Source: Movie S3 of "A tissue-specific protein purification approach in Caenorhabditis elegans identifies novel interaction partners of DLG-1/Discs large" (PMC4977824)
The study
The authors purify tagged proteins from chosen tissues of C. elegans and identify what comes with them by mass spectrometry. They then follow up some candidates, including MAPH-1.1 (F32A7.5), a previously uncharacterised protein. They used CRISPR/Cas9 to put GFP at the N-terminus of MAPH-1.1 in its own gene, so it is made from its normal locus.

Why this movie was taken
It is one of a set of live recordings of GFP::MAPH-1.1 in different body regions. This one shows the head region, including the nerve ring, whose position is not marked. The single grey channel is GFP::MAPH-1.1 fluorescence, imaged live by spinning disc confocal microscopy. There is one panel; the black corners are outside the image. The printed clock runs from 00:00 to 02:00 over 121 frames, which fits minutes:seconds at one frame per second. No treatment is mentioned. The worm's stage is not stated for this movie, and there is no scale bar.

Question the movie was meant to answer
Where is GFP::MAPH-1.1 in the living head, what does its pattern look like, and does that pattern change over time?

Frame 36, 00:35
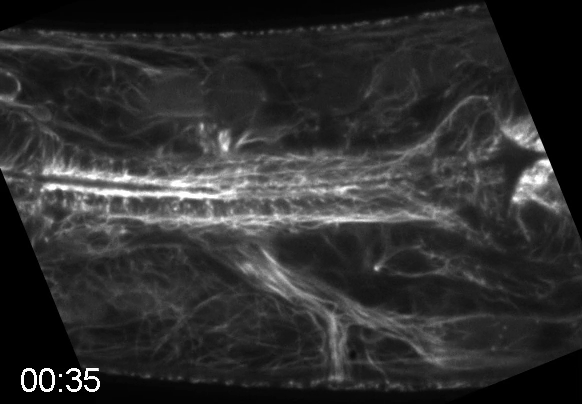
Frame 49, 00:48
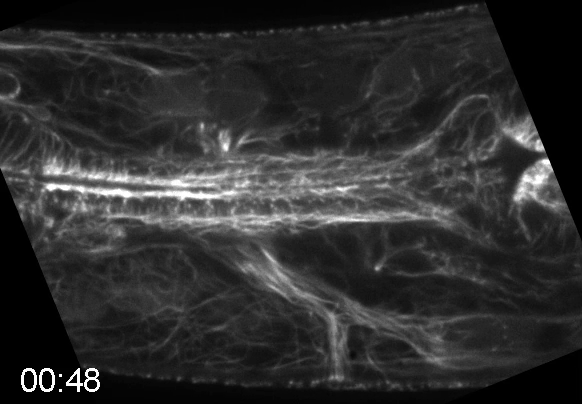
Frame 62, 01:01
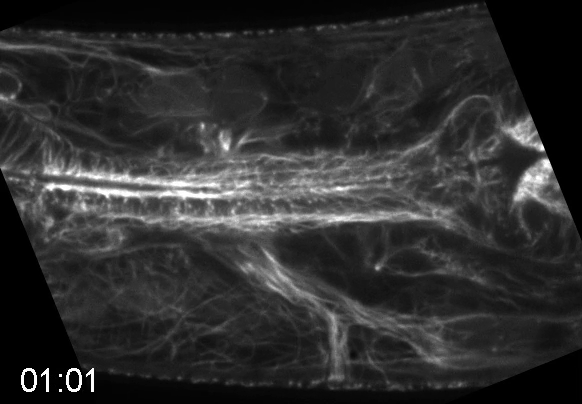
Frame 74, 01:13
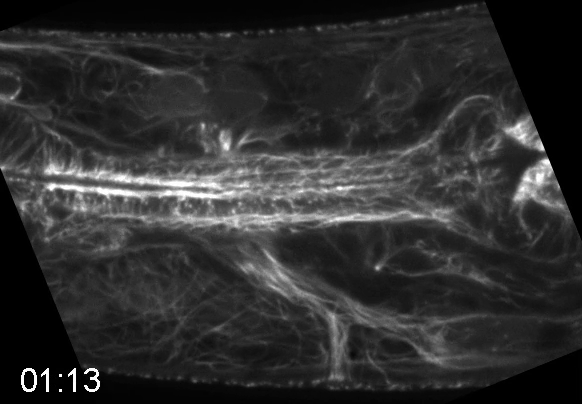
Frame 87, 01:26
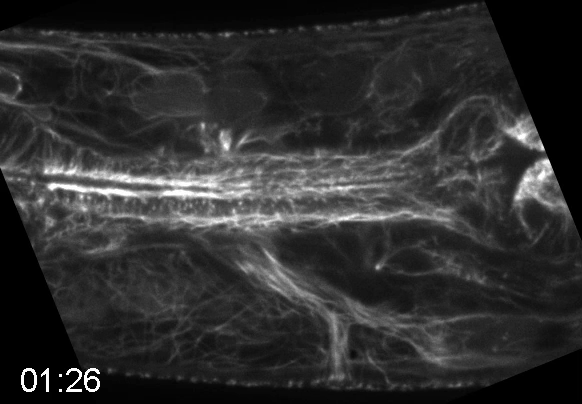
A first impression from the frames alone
Dorsal filaments bend into U-shapes, near-closed loops and waves much tighter than free microtubules would adopt. Seen: curls and narrow oval loops stand out at about 00:30-00:48, a wavy filament hangs below the long dorsal strand at about 00:51-00:54, and paired upright, curved strands persist to about 01:18. Later the same space holds straighter strands. The hairpin, J and ring in the notes lie in other tissues, so tight bending occurs in at least three places. Established: isolated microtubules are stiff over lengths far greater than a cell, so tight curves need motor force, growth against an obstacle, confinement or an altered lattice; overexpressed mammalian MAP1B light chain has been associated with wavy microtubules. Inference: MAPH-1.1 decoration, perhaps raised by the tag, might go with unusually bendable microtubules; ordinary motor buckling or confinement at a curved cell cortex would look the same.

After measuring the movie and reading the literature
Microtubule strands bend into tight loops in worms
In one worm head movie a fine strand carrying a microtubule-binding protein bent within seconds into a tight S-shape, and a muscle movie shows three similar tight bends; what bends them, and whether the protein helps, was not tested.

What cannot be settled comes first. Every movie carries GFP::MAPH-1.1, so no test separates this MAP1-like protein from ordinary forces; there is no tubulin channel, motor perturbation or depth stack.

What is seen is real. In the dorsal head one strand meeting a bright, nearly stationary node changes from an open arc (frame 34) to a serpentine with an upper hairpin and lower U (frames 38-46), then to two upright strands. No frame is repeated and drift is under 3 pixels. At the stated 110 nm per pixel (assumed for the export) the hairpin radius is 0.58-0.69 um and the U 0.57-0.68 um across seven consecutive frames of this single event. Strict limits are met by 7 of 7 U fits but 5 of 7 hairpin fits; synthetic arcs were recovered correctly. Which branch joins the U was judged by eye.

Some measurements went against the note. Random fits found slightly more arcs at frame 1 than in the reader's interval, and their numbers (2 of 120 against 0 of 120 in two control areas) are too small to show enrichment. Tight bends are also seen before and after that interval. Traced curvature failed its own controls and was dropped.

Three further bends were measured in the muscle movie. One curl is present from the start, a second strand closes into a ring between about 40 and 70 s, and a bundle grows a U-shaped notch by 85-95 s. Usable ring fits, 5 of 9, give 0.45-0.51 um; the notch 0.67-0.78 um. Seam and hypodermis show milder bends by eye, the FRAP movie mostly straight strands.

The likeliest cause, by inference, is active buckling or sliding between fixed points. Changes within seconds suit it. Labelled neighbours that look straight argue weakly against a general softening by MAPH-1.1, but the amount bound to each strand was not measured. Static rings nearby may be cell outlines, as in the posterior-bulb movie; the measured strand, continuous with a longer one and moving, fits that poorly without being excluded.

The paper reports dynamic, shrinking arrays and plots FRAP and shrinkage; the passages, Fig. 7 and Fig. S6 do not mention bending. The nearest paper opened shows loops forming live in adipocytes; others attribute bending to non-thermal or compressive forces. What remains new is the setting: four measured bends in two movies. The deciding test is tagged tubulin with and without maph-1.1.

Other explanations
(1) MAPH-1.1 makes microtubules more bendable, about 10%. For: every bent strand carries it. Against, weakly: labelled neighbours look straight (by eye, amount bound not measured); the tag is at its own locus and half-recovery is 6 s (the protein level was not compared with untagged). Not testable here. The recalled MAP1B light-chain link was not verified. (2) Loops outline small cells, vesicles or a curved cell edge, about 12% for the measured strand and likelier for static rings such as the bright one at the left edge. Against: the strand is continuous with a longer one and changes shape in seconds. No 3D data. (3) Crossing or projected strands, about 6%. For: the join to the lower U was chosen by eye, 2 of 7 apex fits fail strict limits. Against: lower U passes in 7 of 7. (4) Actin, about 2%: authors cannot exclude some actin labelling. (5) Drift or repeated frames: excluded.

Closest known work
Nearest: PMC3423385 (opened, passages): living 3T3-L1 adipocytes, tubulin or EMTB label; highly curved microtubules and loops form by displacement, some threaded through fixed places, persisting when polymerisation, actin or dynein-dynactin is disturbed. Same: loops forming live. Left as new: only the setting (worm head and muscle, a MAP1-like label) and radii of about 0.45-0.8 um for four bends. PMC11697242 (opened): bending in fibroblasts attributed to non-thermal forces. PMC4657045 (opened): compressed microtubules on kinesin buckle with short waves. PMC11530598 (opened by keyword): MAP1B chains, no match for bending words. PMC11361732 and PMC6797801 (opened): worm tubulin tagging and lipid droplets; passages seen do not address bending. PMC6514414, PMC10511039, PMC9714909 not opened (search openings only).

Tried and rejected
Percentile curvature on traced paths rejected: synthetic R 5 px read 2.5 px and the straight S1 control detoured onto a side branch. Movie-wide ring detection returned no output and was not repeated, so tissues are not ranked. S1 fits not relied on (rms >1 px): ring1 at frames 121, 141, 191; ring2 at frame 141. Random fits found too few arcs to measure loop lifetime and did not favour the reader's interval. MAP1B waviness searched twice, not found. An earlier draft said the muscle strand curled into rings from 40 s; a check shows the first curl is there at 0 s, so this is corrected.

